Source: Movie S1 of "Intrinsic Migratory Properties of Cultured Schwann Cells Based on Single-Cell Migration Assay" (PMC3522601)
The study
The authors film Schwann cells cultured from the sciatic nerves of 2-day-old Sprague-Dawley rats, first around pieces of nerve and then as single isolated cells, and test with locally applied drugs what F-actin and myosin II do in their movement.

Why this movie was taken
It is part of the basic description of cell behaviour in the explant assay, before cells are purified. Pieces of sciatic nerve were cultured on laminin-coated coverslips for 48–72 h, then filmed in serum-free L-15 medium at 37°C. No drug is applied. It is phase contrast, with no fluorescent marker; cell types are not labelled in the movie, and some cells may not be Schwann cells. The movie opens with a title card, followed by a single tall panel with a clock in minutes at lower left; the last frame reads 50'. The methods give one picture every 5 min over 60 min. Many movie frames are repeats or title frames. No scale bar is visible in the frames checked.

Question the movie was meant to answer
Do cells around the nerve explant move, and if so, how do their shape, processes and cell body change over time?

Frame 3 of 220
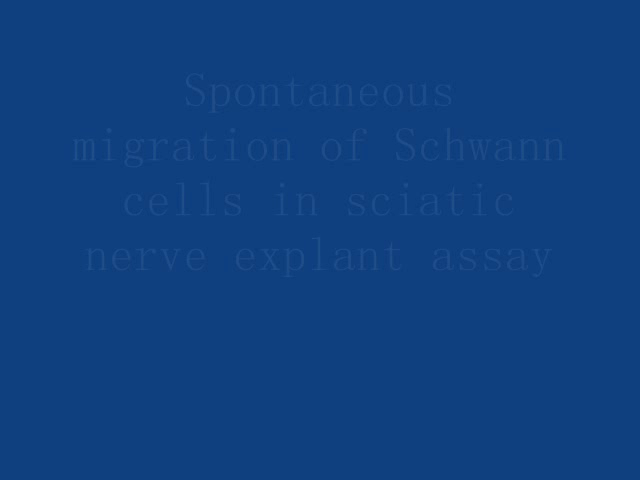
Schwann cells, the glia of peripheral nerve, normally sit along axons inside a basal lamina rich in laminin. In a 2-day-old rat sciatic nerve they are still immature or just beginning to myelinate, and in other work such cells divide and migrate readily. Cutting the nerve into pieces separates its axons from their neuronal cell bodies, so the axons probably degenerate during the 48–72 h in culture, and Schwann cells can loosen from them and crawl out onto the laminin-coated glass, gripping it largely through integrins. Fibroblasts from the nerve sheaths can leave too, so shape alone will not prove a cell's identity.

Cultured Schwann cells are typically spindle-shaped, with a long process at each end of the cell body. In the usual model, actin polymerisation extends the leading process, adhesions hold it, and myosin II contraction helps bring the soma and nucleus forward and retract the rear. With no drug and no serum added, the movie asks whether cells move on their own, and whether process extension and soma movement are coupled.

Only the title card is visible, announcing "spontaneous migration", so the cells' starting shape, position and activity are still unknown.

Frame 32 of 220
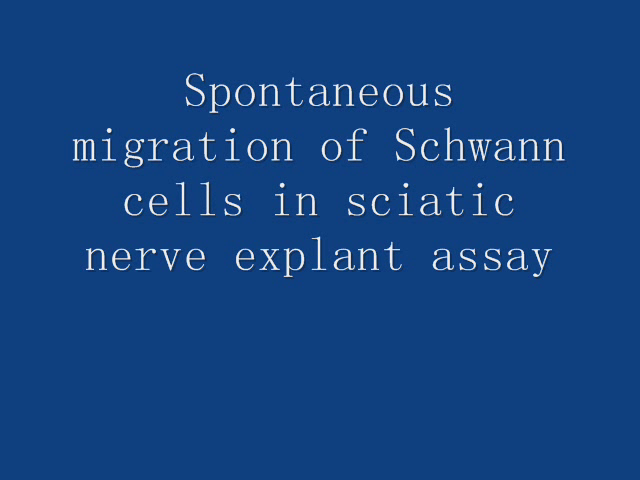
The Schwann cells have still not been shown: this interval holds only the title card, so no biological time has passed and nothing can yet be said about their movement.

The full title names spontaneous migration in the sciatic nerve explant assay, which sets a limit on what the coming frames can prove. "Spontaneous" here means without an applied drug or serum, not without signals. Cells near a piece of nerve still touch laminin and one another, and they probably sense factors such as neuregulin released by the explant or by neighbouring cells. Movement in this setting could therefore be intrinsic, or steered by contact and by the nerve piece, which is presumably why the authors went on to film isolated cells. The useful test will be whether a cell body actually changes position, or whether only its processes lengthen and shorten.

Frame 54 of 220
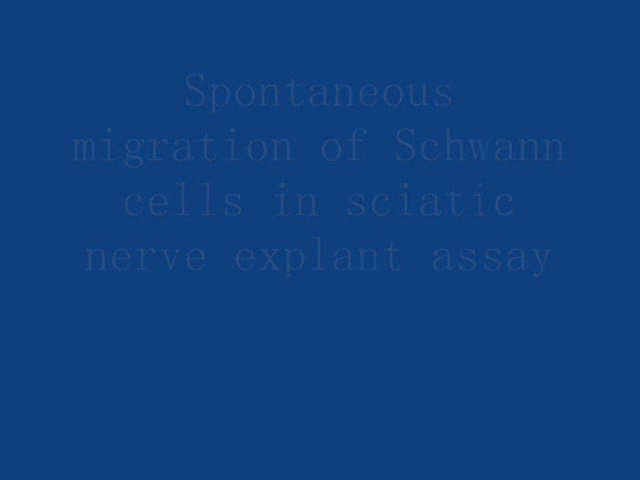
The Schwann cells remain unseen while the title fades out, so no culture time has passed and the movie still offers no evidence about movement.

The sampling will shape what can be concluded once cells appear. With one picture every 5 min, the recording can follow slow steps, such as a process lengthening or a soma shifting along it over tens of minutes. In other cultured cells, lamellipodia and filopodia extend and withdraw within seconds to a few minutes, so much of that actin-driven probing would fall between pictures. A growth tip that looks still could therefore be actively exploring, and a soma that seems to jump may have moved smoothly. The first cell picture should serve as the baseline: where each nucleus-bearing cell body lies relative to its processes, its neighbours and any nerve tissue in view.

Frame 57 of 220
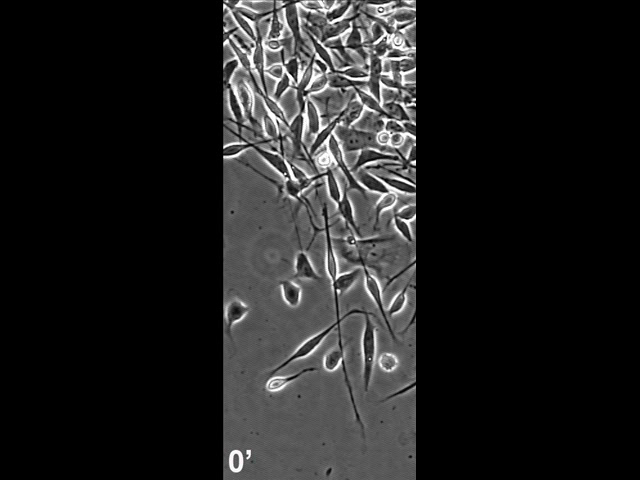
The cells have already spread across the laminin by 0', forming a crowded outgrowth that thins to a few cells beside bare substrate. The nerve piece itself is not recognisable, but it probably lies beyond the crowded side. This gradient suggests outward migration during the earlier culture, with some division probably adding cells.

Most cells are slender spindles with a process at one or both ends, as expected of Schwann cells. The broad, thin, well-spread cells among them are more likely fibroblasts, while the bright round ones are weakly attached and could be dividing or dying.

At the sparse edge, one spindle cell extends a process several soma lengths into open laminin, so reach and soma position are clearly separable. Other processes cross or touch neighbours, making contact guidance possible. A single picture cannot show which end leads, or whether a process is growing or being left behind; these edge cells are the baseline.

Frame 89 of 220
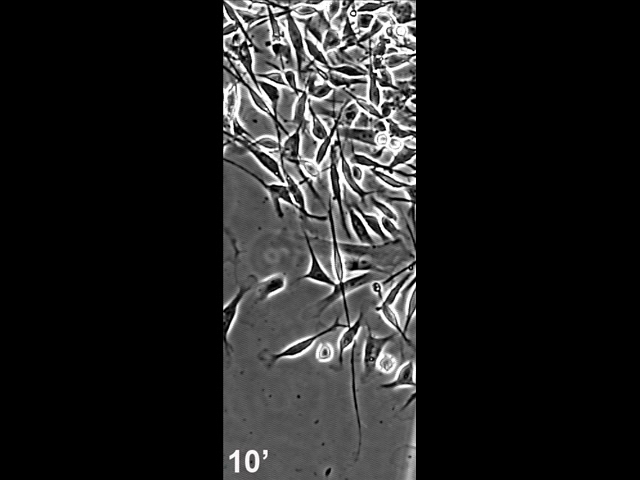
The cells are now visibly migrating without added drug or serum, and their cell bodies change place as well as their processes. One edge spindle shifts its soma outward along its leading process while its rear process shortens. Debris stuck near that rear is drawn after it, faster between 5' and 10'. This fits a held front with actomyosin-driven soma advance and rear retraction, though neither force is seen.

Reach and soma movement can also separate: the cell with the very long process extends its tip slightly while its soma hardly moves. The oblique spindle fans out a lamellipodium-like tip at its outer end as its opposite process shortens.

Two small cells move back toward the crowd, so travel is not simply outward. One appears to round up, then respread as a spindle beside its neighbour's long process, suggesting contact guidance. Rounding here can thus be a passing state of a motile cell, not only division or death as I suggested earlier.

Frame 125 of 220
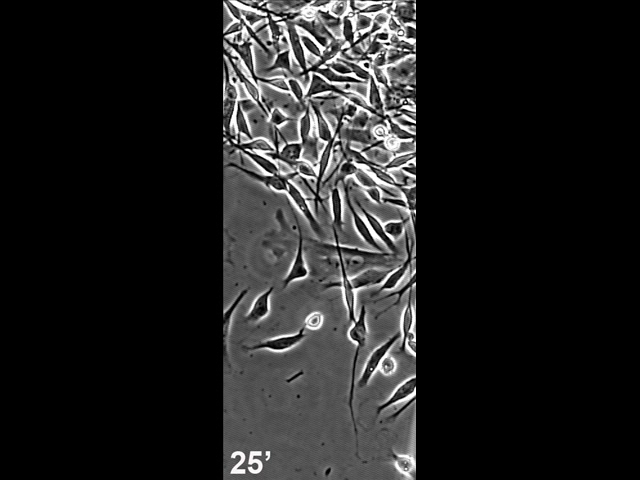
Soma movement now catches up with process reach: the spindle with the very long process carries its cell body outward along it while the far tip stays nearly in place. Reach and soma advance therefore look separated in time here, not uncoupled. The laminin-anchored process probably acts as a track, with myosin II helping to move the soma, though no force is visible. The small neighbour on this process compacts as that soma nears.

The oblique spindle also moves outward as its rear process shortens sharply, and its fanned front narrows, so a broad leading edge is transient. The triangular cell withdraws its contacting side process by 15', leaving a beaded trace that may be retraction fibres, then shifts sideways away from that neighbour. Losing one adhesion may have repolarised it.

An edge cell that was broad at 10' becomes a slender spindle, which weakens my earlier use of spread shape to suggest fibroblasts. The flatter cell behind the edge, which stays spread and only creeps sideways, remains a better candidate.

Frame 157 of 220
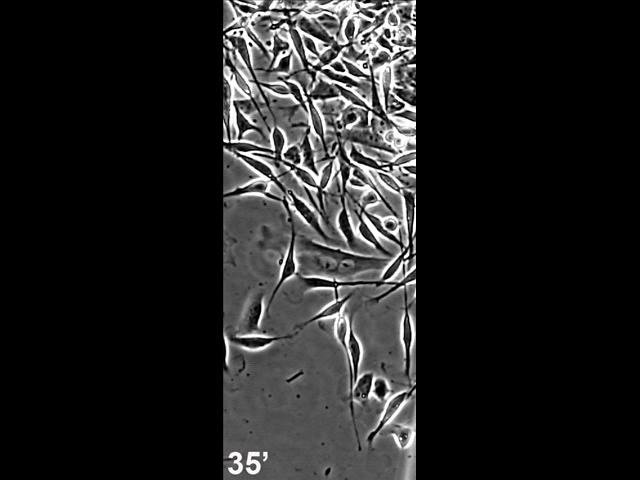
Rear release now joins soma travel, while long leading processes stay as anchored tracks. The soma on the very long process continues outward over both 5-min steps, although the far tip only draws back slightly, supporting extension first and soma translocation later. Between 30' and 35' this cell's rear strand, until then stretched back across the flat cell, is pulled in by more than a soma length. At 35' the soma is brighter and more compact, probably thickened as the freed rear recoils into it. Its small neighbour re-elongates into a spindle and stays ahead, so its compaction was temporary.

A second broad cell, beside the flat cell, narrows into a spindle and slides sideways, trailing a long process; "outward" clearly does not describe every path. The triangular cell instead grows a new opposite process with little soma displacement, becoming more bipolar.

The round cell that touched the rear of the formerly fan-fronted spindle probably respreads as the new spindle appearing there at 30'. Another round cell flattens beside the edge cell that had just become slender, which has now withdrawn its rear and become stubby. Adhesion and cortical tension probably shift during these reversible changes. The flat cell keeps creeping slowly sideways.

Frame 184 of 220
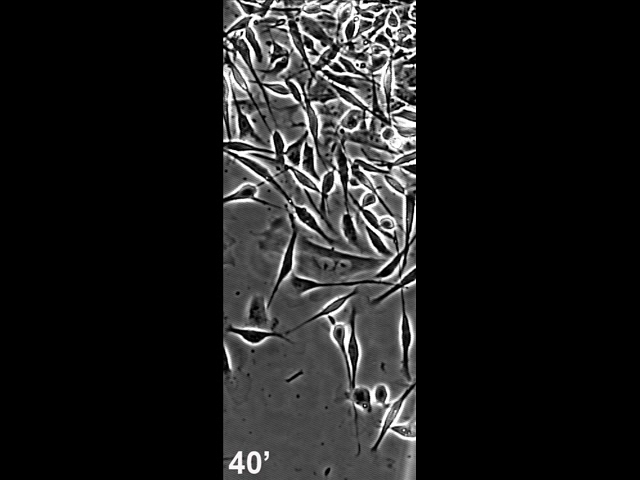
The edge Schwann-like cells are still translocating, with rear release and soma advance occurring at different times. The cell with the very long process draws in the remainder of its rear strand, which at 35' still crossed two neighbours, leaving a short stub, yet its compact soma advances only slightly and its far tip hardly changes. Rear adhesions therefore probably let go in at least two steps, one while the soma was travelling and one as it slowed, so contraction need not move both at once. At the side of the crowd, another spindle shifts its soma along its outer process and trails two thin strands.

The sideways-moving cell widens its front into a fan, probably by renewed actin-driven spreading, while its long trailing process persists. The triangular cell becomes a slender bipolar spindle with little net travel.

The stubby edge cell and the flattened cell beside it draw in further and become compact, so flattening need not lead straight to a spindle. Next to them, a different oblique spindle lengthens its thin front, and a round cell beside it spreads to a point toward it. The flat cell still shows two nucleus-like outlines side by side; it may be binucleate or two overlapping cells.

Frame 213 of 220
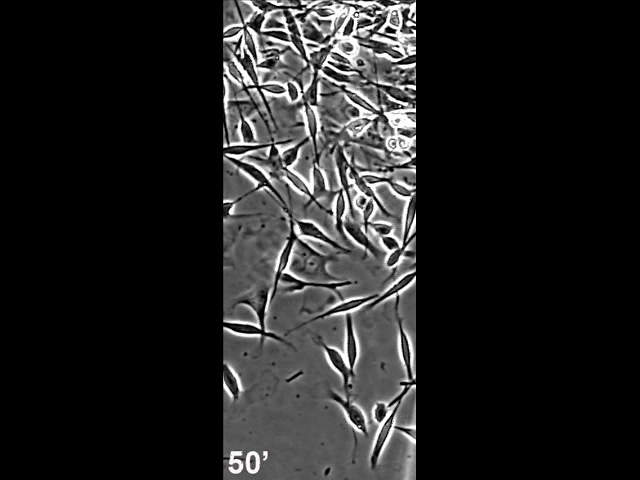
The cells keep cycling between stretching and shortening, and the flat cell, so far only creeping, now shifts abruptly. Between 40' and 45' it pulls in its broad side facing the crowd, leaving a concave margin, probably because adhesions failed under cortical tension. Its two nucleus-like outlines move together away from the withdrawn side, about as far in this one step as in the previous 40 min, which favours one binucleate cell over two overlapping ones. The sideways-moving cell also shortens its trailing process in both steps, while its front stays near the flat cell.

The cell with the very long process resumes outward soma travel, after its rear had largely withdrawn, and its soma flattens and elongates, so compaction was temporary. Beyond it, one of the compacted cells respreads and by 50' is an elongated cell with processes; the other remains compact. The formerly triangular cell shifts its soma only slightly toward the crowd. On the side of bare laminin, a flat granular cell narrows and meets the spindle that once bore a fan, with its far end forked by 50'.

Without added drug or serum, cell bodies do migrate, in individual directions and in steps often out of phase with their processes. Actomyosin control remains an inference here, and explant signals and contacts are not excluded.

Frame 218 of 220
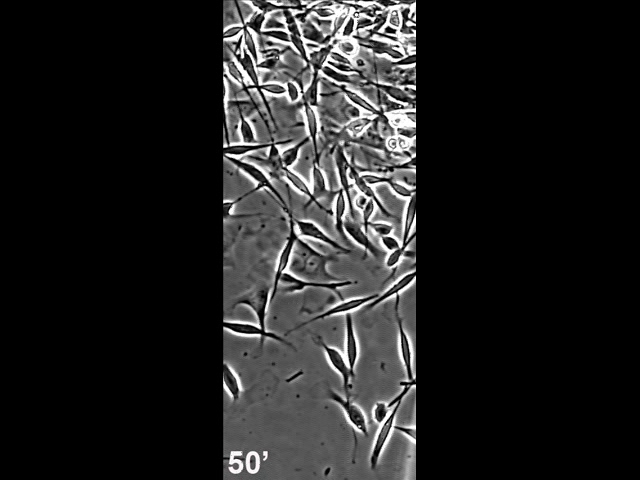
The cells show no further change: the clock stays at 50' and every soma and process keeps its place, so this is the last picture held on screen, not a pause in migration.

The cells therefore end the record mid-cycle, some stretched between two attached ends and others compact, with many still touching neighbours. That mixture fits cells that extend, move their somata and release their rears on independent schedules, not a sheet advancing together. The movie answers its question: cells around the explant do move, reshaping processes and cell bodies as they go. It cannot show whether the compact cells would have respread, or whether any cell would have kept its direction beyond 50 min. Cell identity also remains inferred from shape, and the separate roles of F-actin and myosin II need the drug tests on isolated cells.

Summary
Schwann cells freed from cut nerve grip laminin, probably through integrins. In the usual model, actin extends a process, adhesions hold it, and myosin II helps bring the soma forward and release the rear. At 0' cells had already spread from a crowded zone towards bare laminin, most as slender spindles. By 10' an edge spindle had moved its soma outward as its rear shortened. Between about 15' and 35' somata travelled along long processes whose tips hardly moved, while other cells turned, slid sideways or went back towards the crowd. Between 30' and 40' the cell with the longest process pulled in its rear strand in two steps, its soma turning compact and then, by 50', elongated again. Other cells compacted by 40', and one had respread by 50'. A broad flat cell, which had only crept sideways, abruptly pulled in one side by 45'. Cells therefore alternated between stretching and shortening on individual schedules, not as a sheet. With no drug or serum present during filming, their movement did not need either then, though explant signals and contact may contribute.

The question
Yes, cells around the explant move: somata change position, and processes lengthen, shorten and change number. The soma on the longest process travels a little over two soma lengths in 50 min, while its far tip ends only about half a soma length further out. Small specks on the substrate keep their place from 0' to 50', as does rod-shaped debris from 15', so stage drift does not explain this. Frame 57 gives the baseline; frames 89 to 213 show the changes. The movie answers clearly that cells move and change shape, but only partly how. Five-minute steps miss fast probing and make some tracks uncertain. The longest process can be followed without a break into its soma at 0' and 35', past a neighbouring cell, which supports "reach first, soma later" for that cell; at 20' to 30' and after 40' other cells overlap it. Schwann identity rests on shape, and forces are unseen.

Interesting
1. The longest cell's rear lets go in steps, the larger one between 30' and 35', as the soma compacts. Recoil of a stretched rear is my guess; its timing is visible. In olfactory ensheathing cells, a related glia, active myosin II is richer at the leading front than in the soma or trailing process, and inhibiting it from the rear speeds the soma (PMC5498622), so the rear may not be the main motor. A myosin II activity sensor with faster imaging would test this.

2. Cells gather along that long process, where somata compact and later elongate. A neighbour's process may serve as a track, or contact may trigger contraction. Cultured Schwann cells usually repel each other on contact, through N-cadherin-dependent contact inhibition of locomotion (PMC11052573), so lingering along a neighbour is notable. The association is visible; the guidance is a guess. Sparse labelling and N-cadherin knockdown would test it.

3. Rounded or compact cells seem to respread within one 5-min step, after staying round for anything from one picture to 25 min. Rounding may be a brief loss of adhesion during migration, not division or death. I am moderately confident, because identities could be swapped between pictures. A nuclear and membrane label with a death dye would test it, and local blebbistatin would test cortical contraction.

4. The flat cell shows two nucleus-like outlines from 0', and they move together when one side retracts between 40' and 45'. This favours a binucleate cell, perhaps a fibroblast, over two overlapping cells. Confidence is good for the retraction, moderate for one cell, low for identity and cause. S100 or p75NTR with fibroblast marker Thy1, plus membrane and DNA labels, would identify it; isolated flat cells would test the role of contact.

